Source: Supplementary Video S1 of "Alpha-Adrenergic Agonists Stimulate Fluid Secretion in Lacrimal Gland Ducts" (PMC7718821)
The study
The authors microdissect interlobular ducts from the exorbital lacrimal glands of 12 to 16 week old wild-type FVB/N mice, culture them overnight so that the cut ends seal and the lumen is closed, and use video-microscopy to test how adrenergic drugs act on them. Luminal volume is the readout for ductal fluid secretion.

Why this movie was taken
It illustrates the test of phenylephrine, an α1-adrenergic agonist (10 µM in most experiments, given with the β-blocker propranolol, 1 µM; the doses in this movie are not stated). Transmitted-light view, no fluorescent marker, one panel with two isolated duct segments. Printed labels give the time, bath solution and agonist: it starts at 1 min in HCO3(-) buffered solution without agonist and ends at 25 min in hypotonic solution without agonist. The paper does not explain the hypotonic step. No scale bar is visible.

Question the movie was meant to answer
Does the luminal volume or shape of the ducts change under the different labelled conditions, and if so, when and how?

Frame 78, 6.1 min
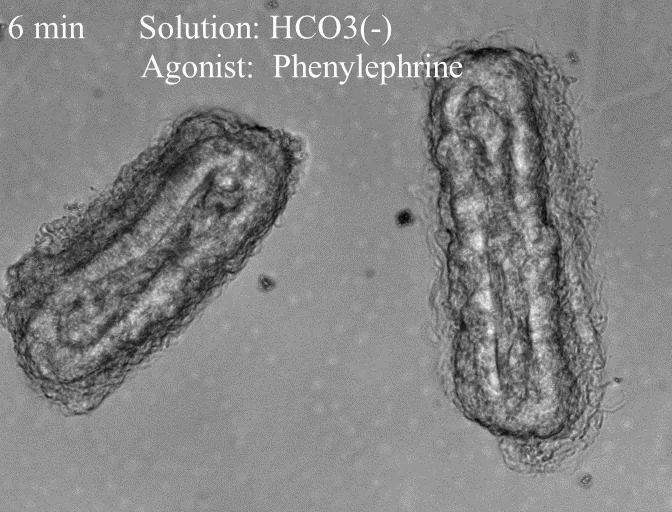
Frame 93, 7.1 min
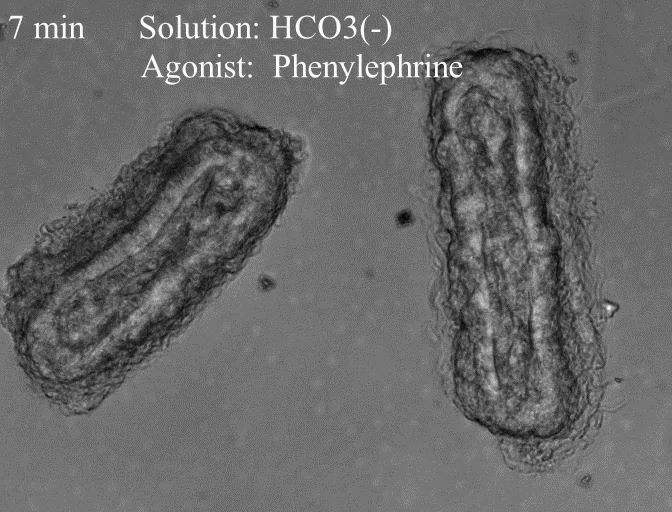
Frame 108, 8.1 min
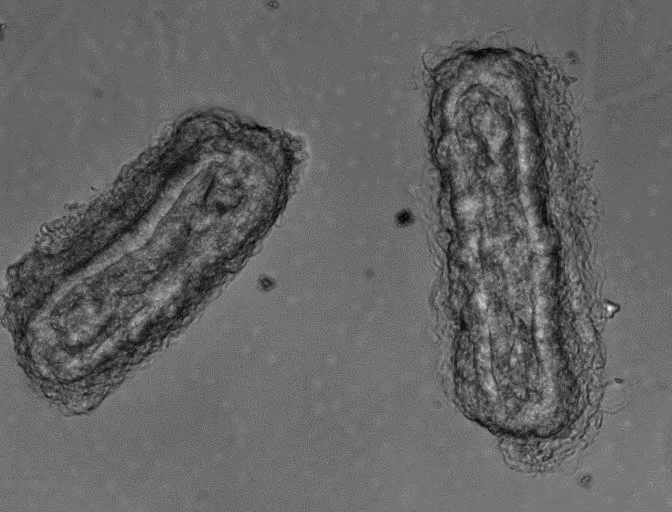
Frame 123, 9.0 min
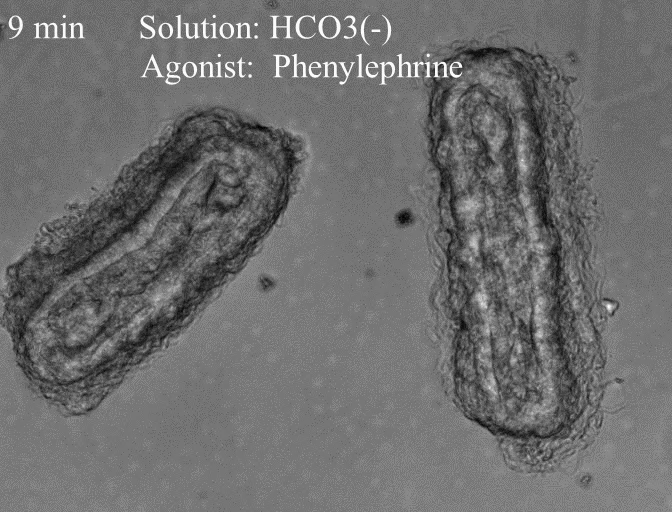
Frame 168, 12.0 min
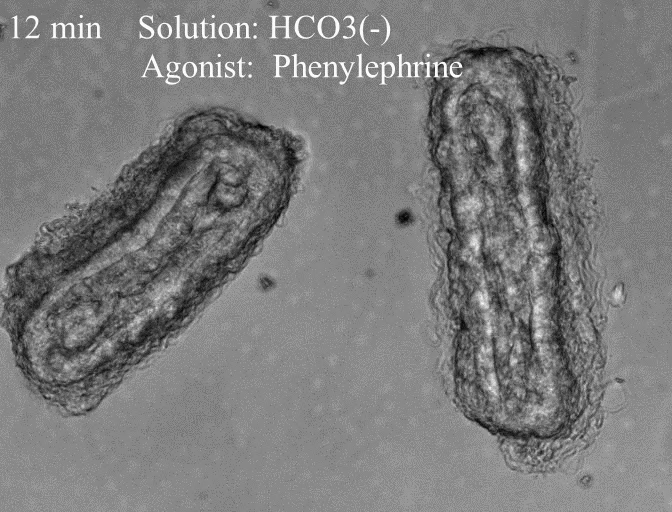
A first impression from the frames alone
Lumens widen by thinning the epithelium inside a fixed outer outline. Seen: between 6 and 8 min both lumens widen by about 30% in the focal plane. The pale epithelium narrows, while the sheath outline and blind ends barely move. Known: secretagogues that open Cl- and K+ channels can shrink secretory cells quickly. Inference: part of the luminal gain may be water given up by the cells, so early luminal swelling may overstate transport from bath to lumen. A slit-like lumen rounding up in the focal plane could also look like widening with little volume gain.

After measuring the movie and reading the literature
Duct lumen widens as its wall thins
Within about two minutes of the drug label, the fluid space inside two sealed tear-gland ducts widened and the wall around it thinned while the outer outline stayed put in the imaged plane; whether the cells actually lost water was not tested.

Three tests this idea needs cannot be run here: cell volume, lumen depth, and a vehicle or receptor-blocked control. The evidence is two ducts in one focal plane of one movie.

In sealed ducts a growing lumen is read as fluid secreted from the bath. Here lumen, cell layer and sheath are all visible, so one can ask whether the whole duct grows too.

The movie is about 21 stills, mostly a minute apart. Nothing changes from 1 to 6 min. By 8 min both lumens have widened. In the left duct the pale epithelium facing the thick sheath falls from 21.7 to 13.6 px, nearly all by movement of its luminal edge; the right lumen goes from 39.5 to 48.0 px. The wall thins in all four left segments and all four right segments measured. Meanwhile long-side outer and basal bands move less than 0.3 px and blind ends no more than 0.5 px. Raw silhouette area spoke against this, rising 0.8-2.6%, but those stills are noisier; with noise equalised the left change is about zero and the right runs from -1.3 to +0.8%. Specks show no drift or gross refocus. The observation is confirmed.

Both silhouettes then grow, by 0.5 to 3.1% at 10-12 min, and the left duct lengthens about 5 px. So whole-duct growth follows the fast widening. The hypotonic step, +4.5 to 6.9%, shows growth can be measured. My earlier statement that the lumen peaks and reverses holds only for the right duct; the left lumen stays wide.

If cells kept their volume around a round lumen, the wall should have moved out 2 to 3 px a side or the duct lengthened 10 to 20%. It did neither, implying 9 to 17% wall loss, an order-of-magnitude figure. Salivary acinar cells lose about 20% under carbachol. Water leaving the cells first, with bath fluid following, is therefore my preferred but untested reading, about 0.5.

The main rival is geometry: a slit rounding up, or wall shifting out of plane, could look the same with no cell losing water. Contraction is also possible.

The paper reports luminal volumes and rates as bars and never wall thickness, cell volume or outer size (text; Figures 1-5). Secretory shrinkage is known in other cells. This is at most a new case of a known kind, and a caution that early luminal gain need not equal bath-to-lumen transport.

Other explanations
1) Slit-like lumen rounding up or wall moved out of plane, little cell volume loss. FOR: irregular lumen, depth never imaged; with no volume gain, depth would have to fall 18-27%. AGAINST: needs similar rearrangement in two ducts. About 0.27.
2) Bath-to-lumen secretion with growth along the optical axis. FOR: it is the paper's reading, and both silhouettes do grow by 10-12 min. AGAINST: no in-plane growth by 8 min, though the hypotonic step shows in-plane growth is measurable. About 0.14 as main cause of the early change.
3) Contraction or cytoskeletal shortening of cells. FOR: phenylephrine raises Ca2+. AGAINST: ends do not pull in. Cannot be separated from rival 1. About 0.05.
4) Focus, tilt or contrast artefact. FOR: brightness and noise change at 7-8 min. AGAINST: specks steady, outer bands correlate 0.95-1.00, graded change in both ducts, and it persists when brightness returns. About 0.04.

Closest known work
NEAREST: PMC4568516 (opened): carbachol makes human salivary acinar cells lose about 20% of volume, used as a readout of secretion. Same: fast secretagogue-linked volume loss. Differs: acinar cells, muscarinic agonist, dye measurement, no sealed lumen. Left as new: in-plane wall thinning in lacrimal ducts after an alpha1 agonist, 2 of 2 ducts, and its bearing on sealed-duct assays.
PMC11114615 (opened): same laboratory and assay; phenylephrine secretion and hypotonic swelling from luminal volume; passages read give no wall thickness or cell volume. It reports luminal swelling in hypotonic solution, whereas lumens narrow in this movie.
PMC8352588 (opened): salivary acinar model with cell volume falling through secretion.
PMC5960480 (opened): cell volume decrease on CFTR activation in Caco-2 cells.
PMC9262821 (opened): salivary duct model; duct cells hold volume or swell during stimulation, the opposite direction, assuming no direct neural response.

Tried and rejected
Withdrawn from the first version: that luminal volume peaks within 2 min and then reverses, which holds in 1 of 2 ducts (right), not the left. Template matching of the luminal edge failed (correlation about 0.6) and was replaced by edge tracing; the lumen-tip matches in a check also fell to about 0.6-0.8 and were not used. Uncorrected silhouette area was confounded by image noise and was repeated with noise equalised. Unstable basal traces (left lower-side, right sheath-side) were dropped. Ten searches of open-access titles and abstracts found no measurement of lacrimal duct cell volume under adrenergic stimulation; that is a limited search.

